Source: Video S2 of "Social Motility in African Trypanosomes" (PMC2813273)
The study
The authors grow the procyclic (tsetse fly midgut) form of the parasite Trypanosoma brucei on semisolid agarose plates instead of in suspension culture, and film how the cells move and arrange themselves on the surface.

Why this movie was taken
It is a closer view, with finer time resolution, of the edge of a densely packed group of parasites and the surface beside it. About 50 µl of suspension culture was spread over a 0.4% agarose plate, and filming began about 24 h after plating, at 28°C and 5% CO2. No knockdown or added stimulus is described for this movie; which of the motile procyclic lines was used is not stated. Single greyscale panel, 10x objective, no fluorescent marker described; the contrast method is not stated. One image every 5 s, 351 frames, about 29.3 min in total. No clock or scale bar is visible in the frames supplied.

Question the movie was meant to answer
How do the group, the cells at its edge and any cells lying outside it behave over time, and does their arrangement change?

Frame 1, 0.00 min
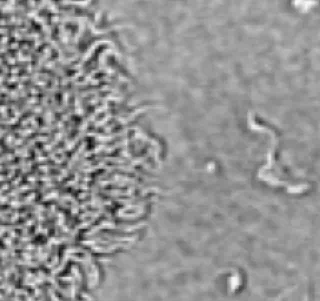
Procyclic *Trypanosoma brucei* are slender, single-flagellated cells adapted to the tsetse midgut. From other work, the flagellum runs attached along most of the cell body, and dynein-driven waves, travelling mainly from its tip toward its base, pull the cell forward flagellum-first while the body twists. Reversed or irregular beats make the cell tumble and turn. In the fly these parasites live crowded against gut surfaces, so a thin film of liquid on agarose tests how they move when confined and in contact with neighbours, which suspension culture does not show.

About a day after plating, the parasites have already formed a dense group. Its interior is so tightly packed that individual bodies cannot be traced, and it may be more than one cell deep. At the margin, cells resolve as curved or roughly parallel slender bodies, several with thin ends reaching onto bare agarose, probably the flagellum-bearing anterior tips. The border is ragged, with small lobes. Beyond it, a sinuous chain much longer than the edge cells is probably several parasites joined or touching, while the compact bright bodies could be rounded cells or debris. One frame cannot show who is moving, or whether the group will advance or take in the outliers.

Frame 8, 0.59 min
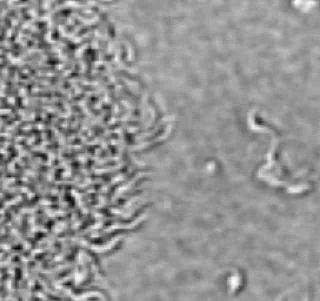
The parasites in the group are vigorously motile, yet they stay together. Edge cells bend, swing and regroup within single 5 s steps, with loops and parallel fans forming and dissolving along the margin, and the packed interior never keeps the same pattern. Growth or division is far too slow for this, so flagellar beating is the likely motor. Beats in procyclic cells take well under a second, so this sampling shows only their outcome, and individual cells cannot be followed reliably.

Thin ends repeatedly reach onto bare agarose, but no cell is seen to leave, and small lobes shift without a clear net advance of the border. Cell-cell adhesion or surface tension at the rim of the liquid film probably holds them back; these frames cannot separate the two.

The sinuous chain and compact bodies outside stay fixed, which weakens my reading of the chain as joined live parasites: it could be stuck or dead cells, or debris.

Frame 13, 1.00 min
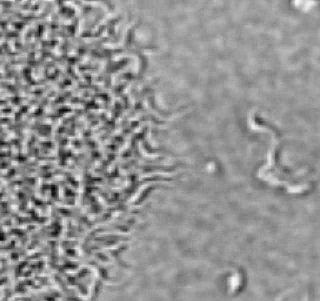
The edge parasites now reach farther onto bare agarose, and the margin bulges slightly outward along its middle and upper part. Until about 0.84 min the farthest tips stay at much the same distance. In the last two or three images several slender cells point outward side by side, their thin ends nearing the small compact body outside. The upper shoulder also fills with curved cells, while lower down the outline gains little.

Cells pulling flagellum-first, crowded from behind, would probably push the rim out locally where several happen to align. Steric contact or coupled beating could produce that alignment, and the liquid film may be spreading with them. The bulge is smaller than a cell length and rests on few images, so it could still recede. The approach to the compact body may be chance; no contact is seen.

The bases of the projecting cells remain in the group and none detaches. The packed interior keeps reshuffling, and the fixed objects outside have not moved.

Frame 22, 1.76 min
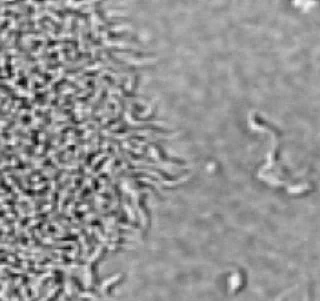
The edge parasites push out, fold back and push out again in the same stretch of margin, so the reach at 1.00 min was a temporary excursion rather than the start of a steady advance. By 1.17 to 1.26 min the outward-pointing cells have given way to arcs lying along the border. At 1.34 min a tapered bundle of several cells extends again, and successive loops and fans then hold about the same reach to 1.76 min, without passing the earlier limit or clearly touching the compact body.

Cells pulling flagellum-first probably make each projection, then turn when the rim of the liquid film or attachment to neighbours stops them. Recurrence at one place suggests a local bias, perhaps crowding behind or a wetter patch, but two excursions could also be chance.

The projection's base now looks fuller, with more cells behind the leading tips, and the margin just below it has filled slightly. A sustained gain is not established. No cell clearly escapes, and the outside objects stay fixed.

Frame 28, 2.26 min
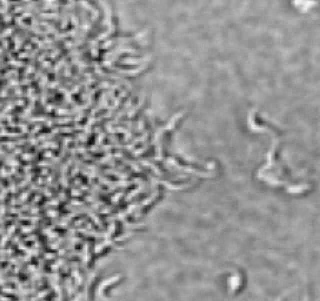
The edge parasites now reach the small compact body outside, farther than in either earlier excursion. From 1.84 to 2.18 min their loops and fans re-form at much the same limit; then, within one 5 s step, a narrow bundle extends and its tips overlap or touch the body. The body does not move, so it is probably stuck to the agarose. Chance contact during vigorous beating explains this as well as attraction would. A meniscus around the body could also help draw the cells over, but that is a guess.

Behind the tips, densely packed cells now occupy ground that held only separate projecting cells at 1.76 min, and the middle margin has become a broad wedge. Its filling, visible by 2.09 min, makes a local advance more credible than before, probably through cells crowding in behind the leaders. The bundle stays joined to the group.

A short curved cell-like body at the lower margin keeps its pose while neighbours sweep past, so it is probably immotile or dead.

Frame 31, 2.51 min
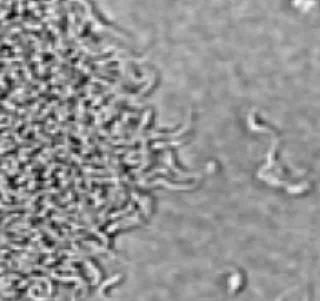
The edge parasites keep contact with the small compact body for about 10 s, then lose it, so touching it has neither captured the body nor anchored the group there. Tips still overlap it at 2.34 and 2.43 min; by 2.51 min the nearest ones stop just short, and the body has not moved. A slender cell reaching it holds almost the same pose from 2.26 to 2.34 min while its neighbours become loops and arcs. It may have been briefly caught on the body or in liquid around it, although similar poses 5 s apart could hide fast beating.

The middle wedge persists without clear further gain. Its leading part loosens into separate cells that bend and realign outward, so the ground is kept although its occupants keep rearranging. Cells above and below the wedge also extend, in short-lived fans, probably from the same flagellar pushing and turning. No parasite detaches, and the likely immotile cell at the lower margin stays put as active neighbours crowd up to it.

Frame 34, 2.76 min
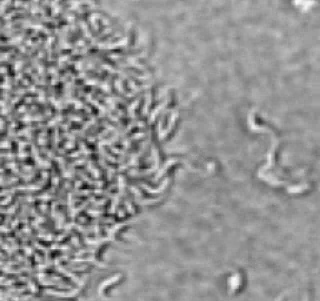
The parasites are consolidating the bulge from behind while its foremost cells keep reaching out and folding back. At 2.60 min several slender bodies converge on the small compact body, their tips at or nearly touching it, so contact is recurrent. They stop just short at 2.68 min. By 2.76 min the leaders have mostly curled into arcs and loops closer to the group, leaving only a faint thin extension toward the body, possibly a flagellar tip.

Packed cells now fill much of the wedge's base, and the upper shoulder has filled outward across successive images, giving a broader, rounder front. Crowding by motile cells, perhaps with a spreading liquid film, would explain this better than pursuit of the compact body, though a guiding influence is not excluded. Rounded loops at the lower flank at 2.60 min are gone 5 s later, and that flank gains little.

No parasite clearly detaches. The probably immotile cell and the outside objects stay fixed.

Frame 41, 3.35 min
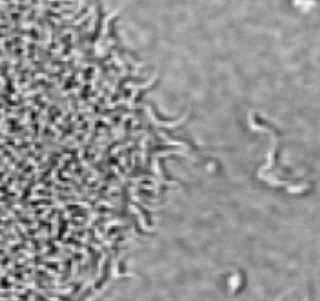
The group is now gaining ground along its lower flank while part of the upper shoulder draws back, so crowding at the rim seems to be redistributed rather than pushing evenly outward. The outline by the upper shoulder falls inward of its 2.76 min position, so the filling described there was partly reversible. Lower down, packed parasites occupy formerly bare agarose.

At the front, one bent parasite keeps nearly the same pose from 2.76 to 3.01 min, its thin end directed at the compact body, while its neighbours rearrange. This strengthens the idea of brief catching, probably by the flagellar tip or local liquid, though no attachment is resolved. By 3.18 min hairpin loops have replaced it, and separate cells reach out again at 3.26 to 3.35 min.

Active cells touch the probably immotile cell by 3.01 min. It remains recognisable at 3.26 min but not at 3.35 min, so the group has covered or displaced it, or it moved itself. No parasite clearly leaves.

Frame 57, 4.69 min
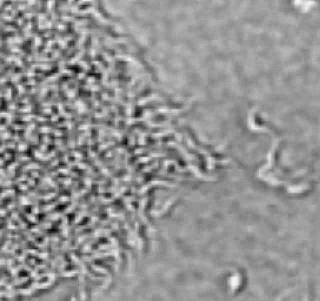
The group is now making its largest advance so far at its middle, and covers the ground where the small compact body lies. Tips meet the body at 3.60 and 3.77 min. From 4.02 min it is hard to pick out among looping cells, although a faint spot still shows at its place at 4.19 min, so the parasites have probably passed over or around it. It was therefore only a temporary limit to their reach.

By 4.44 min many slender cells lie side by side along a broad, outward-facing front. At 4.69 min the front has narrowed to a point beyond the body's position, with a faint thin extension toward the sinuous chain, possibly a flagellar tip. Packed cells have filled in behind it. Flagellar pulling, steric alignment and a spreading liquid film would together explain this; attraction to the chain is not shown.

The upper shoulder has refilled, while the lowest margin has drawn back, which suits redistribution of cells more than uniform expansion. No parasite clearly detaches, and the chain remains fixed.

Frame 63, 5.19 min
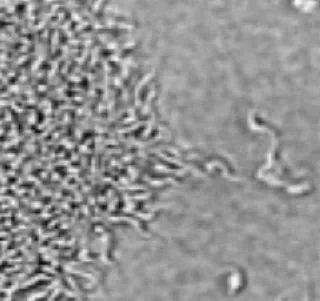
The parasites at the front have thinned from a pointed bundle into a narrow strand, still joined to the group and now ending just short of the sinuous chain. From 4.69 to 4.94 min several slender, wavy cells lie side by side in it. By 5.02 min its tip almost meets the chain, and by 5.11 to 5.19 min one or a few cells remain there, with an arched body and a thin end pointing outward. Leaders probably keep pulling flagellum-first while neighbours turn back toward the group. Contact with the chain is not resolved, and the chain neither moves nor changes shape.

The packed wedge behind the strand has drawn back, and the upper shoulder beside it has fallen back too, so the middle advance was partly reversible. The lowest margin fluctuates without a clear gain, so the withdrawn cells cannot be seen filling another stretch of the rim; they probably crowd back into the interior. Along the lower flank, cells line up in parallel fans that re-form between images, probably through steric contact. There, a long curved cell swings out from 4.86 to 5.02 min but is no longer distinct by 5.11 min; its detachment is not seen.

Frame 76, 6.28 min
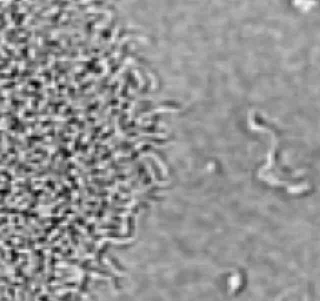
The parasites have pulled their forward strand back into the group, so the middle advance was a longer excursion rather than a lasting gain. By 5.36 min the strand has broken up into a few bent cells, and by 5.69 min the small compact body lies exposed exactly where it was before, so it stayed stuck while cells passed over or around it. The front recedes further by 5.94 min, then changes little.

The leaders probably turned or reversed their beat, while contacts with neighbours or surface tension of the liquid film drew them back; these frames cannot separate the two. No parasite is seen left behind, which fits retention at the rim.

Meanwhile packed cells fill the lowest margin, although the flank just below the former wedge draws back with it, leaving a broader, blunter border. This suggests that cells are redistributed along the rim. A hooked cell at the upper shoulder keeps a similar reach from 5.36 to 5.69 min, then is no longer distinct. The chain remains fixed.

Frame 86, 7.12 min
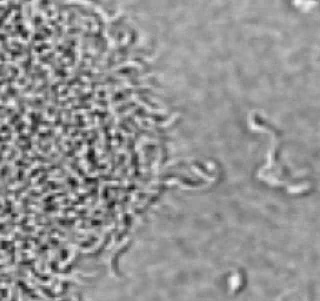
One parasite now appears to have been left outside the group beside the small compact body, the first apparent separation in this movie. The middle front pushes out again by 6.45 min, and several slender cells reach the body at 6.53 min. By 6.70 min the others have pulled back, but a short, wavy cell remains against the body, with a narrow gap of agarose behind it. It keeps almost the same pose to 7.12 min while nearby cells change theirs every few seconds, so it is probably caught on the body or in liquid around it, rather than swimming away. A thin flagellar link to the group could be too faint to see.

The isolation is brief: the front nearly touches it at 6.86 min, and by 7.12 min another curved cell or two bridge the gap and loop beside it. Packed cells fill in behind, while the lowest margin draws back, again suggesting redistribution. The sinuous chain stays fixed.

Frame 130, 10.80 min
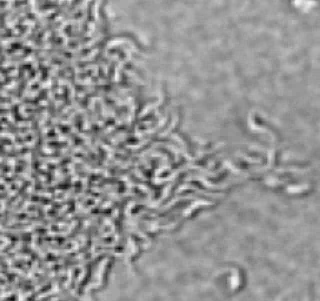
The group has now bridged to the sinuous chain, and its first close approach appears to have set part of the chain moving. One cell stranded beside the compact body changes pose between 7.28 and 7.37 min, and at 7.70 min bare agarose still separates it from the front, so it is probably alive and only held in place. The wedge has re-covered it by about 8.0 min.

At 8.12 min a slender cell reaches from the wedge almost to the chain's lower bend. That bend, unchanged until then, takes a new shape within the next 5 s, as the tip withdraws and with little added cell area. The chain therefore probably includes live parasites, stranded until touch or arriving liquid freed them; a cell transferred from the group is an alternative. By 8.96 min an oval loop lies along its lower part, and further short bodies appear beside it from 9.21 min although the front has drawn back.

From 10.30 min the body at the bend shifts and then loses its outline as wavy, aligned cells form a nearly continuous bridge, complete by 10.80 min and backed by a fuller wedge. The chain's hook, long segment and bright outer end remain fixed. Flagellar pulling, plus wetting or trails from earlier visits, would probably make such repeated crossings easier.

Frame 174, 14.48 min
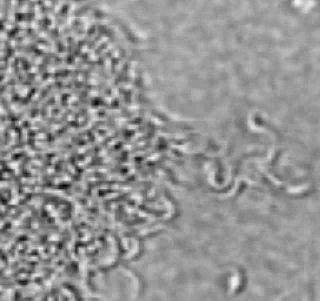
The parasites hold their bridge to the sinuous chain for at least two minutes, longer than earlier excursions, then let most of it go. Several slender cells lie side by side along it at 11.39 min, and cells coil in nested arcs at its base at 12.05 min. By 13.23 min the bridge is a narrow strand, and by 13.90 min it is only one or a few cells wide as the wedge behind draws back.

At 14.48 min a U-shaped cell and a wavy neighbour remain between the group and the chain, joined to the front by faint thin ends at most. The leaders probably turned or reversed while adhesion or a local liquid film held a few behind. This supports easier crossing along an earlier path, but not a permanent link. The chain's hook stays fixed, though the bodies beside its lower end change.

Meanwhile broad, smooth arches form along the lower flank, probably cells bending against the liquid rim. The group keeps redistributing cells, with no net advance of its packed edge.

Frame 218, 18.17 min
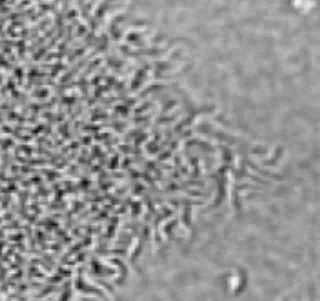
The group has now reached the sinuous chain with a broad front and taken most of what was left of it apart. The parasites rejoin the U-shaped cell by 15.07 min and line up along the chain by 15.74 min. Its bright outer end keeps its place until 16.24 min, then loses its form within one 5 s step as slender cells lie against it. The hook holds until 17.75 min while cells crowd against it; at 17.83 and 17.91 min a slender body in its place turns and straightens, and from 18.00 min the site is bare agarose.

Each piece thus went only after active cells reached it. Beating neighbours probably loosened it, or liquid arriving with the group freed stranded parasites to swim. The turn before the hook vanished fits a live cell joining the group, although a passively dragged one is possible and its path cannot be traced further. A short curved body at the long segment's lower end keeps its place from 17.41 min, so the U-shaped tip now at the front is probably a remnant of the chain.

Behind the tips, packed and looping cells have filled a much wider wedge, and the upper shoulder has also moved outward. Near 18 min the packed area is about a third larger than at the start, the most substantial advance so far, though earlier ones receded. The other compact bodies, out of reach, stay fixed.

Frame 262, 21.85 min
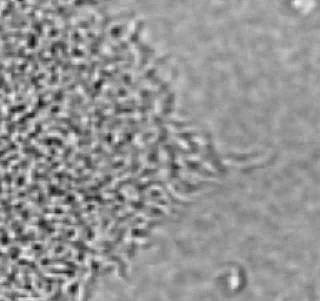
The group is giving back much of its broad advance but keeps a thin outpost where the chain lay. The wedge is still well filled at 19.42 min. By 20.01 min its packed part has withdrawn, exposing a strand one or a few cells wide. Cells refill the strand's base as an arch at 20.59 min, then as aligned, converging bodies by 21.85 min, without regaining the earlier width.

The strand's outer end is still changing shape from 18.75 to about 19.5 min, but from 19.6 min it keeps almost exactly the same upturned pose to 21.85 min, while the cells behind rearrange. At 20.84 min it even stays in place across a gap of agarose. The same cells are therefore probably being held there, by adhesion or a thin liquid film, rather than replaced by others on one wetted path. The tip lies close to the former lower end of the chain's long segment, so a stuck remnant is also possible. The hook does not reappear. The small compact body is no longer distinct in the ground exposed at 20.84 min, although the strand crosses its place and could hide it.

Loops and fans form and withdraw along the lower flank, and the upper shoulder ends slightly farther in. Flagellar beating thus keeps reshaping the rim, but holding new ground probably needs continued crowding from behind. No new separation is proven.

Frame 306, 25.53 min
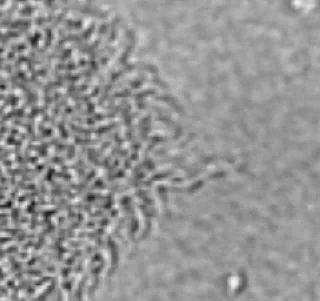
The group keeps withdrawing its packed wedge, and the long-held outpost finally gives way. At 22.44 min slender cells still converge at the strand's base, but by 23.11 min most have drawn back, leaving a thinner, longer strand. Its wavy outer end keeps nearly the same upturned pose until 24.44 min, although at 24.28 min faint thin lines at most join it to the front. Holding that pose for nearly five minutes while neighbours rearrange favours the same cells being held by adhesion or surface liquid over successive cells following one path.

The release is abrupt: cells from the front reach the strand's inner part by 24.44 min, and within the next 5 s step the outer end is gone. By 24.61 min a shorter, kinked body lies nearer the group, and by 24.95 min an oval loop has formed at its base. By 25.53 min a wavy line of a few cells extends again, but less far. This argues against a permanently stuck remnant: neighbours beating against the held cells, or liquid they brought, probably freed them, though the loss just after contact could be coincidence.

Above and below, fans and hairpin loops re-form without clear net gain, so flagellar activity continues even as the front recedes.

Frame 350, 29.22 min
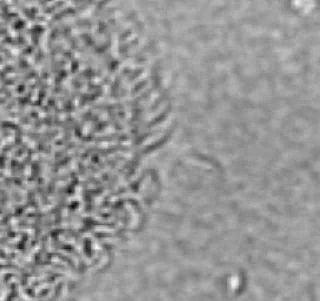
The group refills its wedge twice more, then pulls back and leaves one parasite apparently stranded outside as the movie nears its end. By 26.12 min several slender cells converge on the thin strand, and by 26.79 min looping cells have broadened its base. The base thins at 27.37 min and is packed again by 27.96 min, with one curved cell at the tip. That cell, or a similar one, keeps nearly the same arched pose from 28.30 to 29.22 min while the front behind it draws back, joined by a faint thin line at most at 28.63 min and lying across a gap of agarose at 29.22 min. Adhesion or a thin liquid film probably holds it while the others turn back; a flagellar link too faint to see is possible.

Obliquely aligned cells now form a fan above the gap, while loops line the lower flank and the lowest margin recedes. Motility thus persists. Across the movie, exploration has been mostly collective and reversible, and the packed area is back near its starting size, whereas the chain that the group reached has not reappeared.

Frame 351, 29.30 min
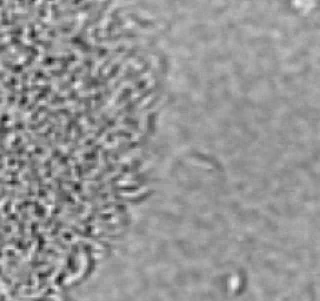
The parasites end the movie still beating vigorously but held at the rim, with one apparently stranded outside. Within this last 5 s step the obliquely aligned fan above the gap breaks up into shorter, differently oriented bodies and one cell lying along the border. The loops below it give way to a few parallel cells pointing outward, and the packed interior takes on an entirely new pattern. Such alignments are therefore short-lived, as expected if flagellar beating and steric contact keep remaking them.

The arched parasite outside keeps almost the same pose, which supports its being held by adhesion or a thin liquid film, although it could also be immotile. A faint thin line, possibly a flagellar tip, reaches from the outward-pointing cells toward it, so complete separation remains unproven. One step is too short to show whether the group would rejoin it, as it seemed to do with earlier outliers.

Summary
Procyclic trypanosomes on this surface behave as a crowded, motile collective. Flagellar beating, known from other work to pull cells flagellum-first, probably drives the restless rim, while cell contacts and the liquid film's edge probably hold cells back and align neighbours. The packed interior reshuffles between images throughout.

From 0 to 2.3 min, the rim probes outward and reaches a small compact body. Longer wedges and strands follow, nearly meeting the sinuous chain by 5.19 min, then withdraw by 6.28 min. At 8.12 min a slender cell almost touches the chain's lower bend, and within 5 s the bend, unchanged until then, takes a new shape. A nearly continuous bridge forms by 10.80 min, as the body at the bend loses its outline, and thins by 13.90 min. A broad advance lines up along the chain from 15.74 min; the chain's outer end is lost at about 16.3 min and its hook turns and goes by 18.00 min. The group's packed area is then about a third larger than at the start. The wedge retreats from about 20 min, an outpost held in one pose since about 19.6 min gives way abruptly at about 24.5 min, and smaller excursions follow. At 29.30 min the middle front and packed area are near their starting values, the upper shoulder lies farther out, the lowest margin lies farther in, and an arched cell appears stranded.

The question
The movie answers this largely. The group stays cohesive and active, and its edge cells repeatedly extend together, realign and withdraw (2.51, 5.19, 18.17 and 29.30 min). Its overall advance toward the chain grows until about 18 min and then reverses. Outside, the chain is motionless until cells from the group reach it, then is dismantled in steps, at about 8.2, 10.3 to 10.8, 16.3 and 17.8 min. This fits contact freeing live parasites that join the group, though none could be followed into it. In the paper's other movies, neighbouring groups fuse, one pair through a narrow bridge. The small compact body is no longer distinct at the end, but cells lie over its place; the outside bodies not reached by cells stay fixed. Apparent separations (7.12, 14.48 and 20.84 min) were followed by renewed contact; that at 29.22 min was not, before the movie ended. At 5 s intervals, unlabelled cells cannot be traced, so recruitment is likely but not proven, and signalling and directed attraction remain untested here.

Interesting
1. Each part of the chain moves or goes only after group cells reach it. Stranded live parasites may be freed by arriving liquid, by beating neighbours or by a contact cue. Confidence is high for the order of events, low for the mechanism. Label outside cells with a fluorescent protein plus a viability dye, and compare contact by motile and flagellar-motility-mutant groups.

2. Excursions recur along the same middle stretch, toward the compact body and chain, and shrink after the chain has gone. A wetted path, local crowding or a cue from outside cells could bias them; other work reports that groups alter their movement when other parasites are nearby (PMC4683075). Confidence is moderate for recurrence, low for attraction. Place live cells, killed cells or inert beads at random positions around groups, and image the film height.

3. A few cells at an outpost hold nearly the same pose for almost five minutes (about 19.6 to 24.4 min), then are released within 5 s after neighbours reach them. They may be held by adhesion or a thin film, or be immotile. Confidence is high for the persistence, low for its cause. Use sparse labelling with high-speed imaging of flagella, and vary agarose wetness.

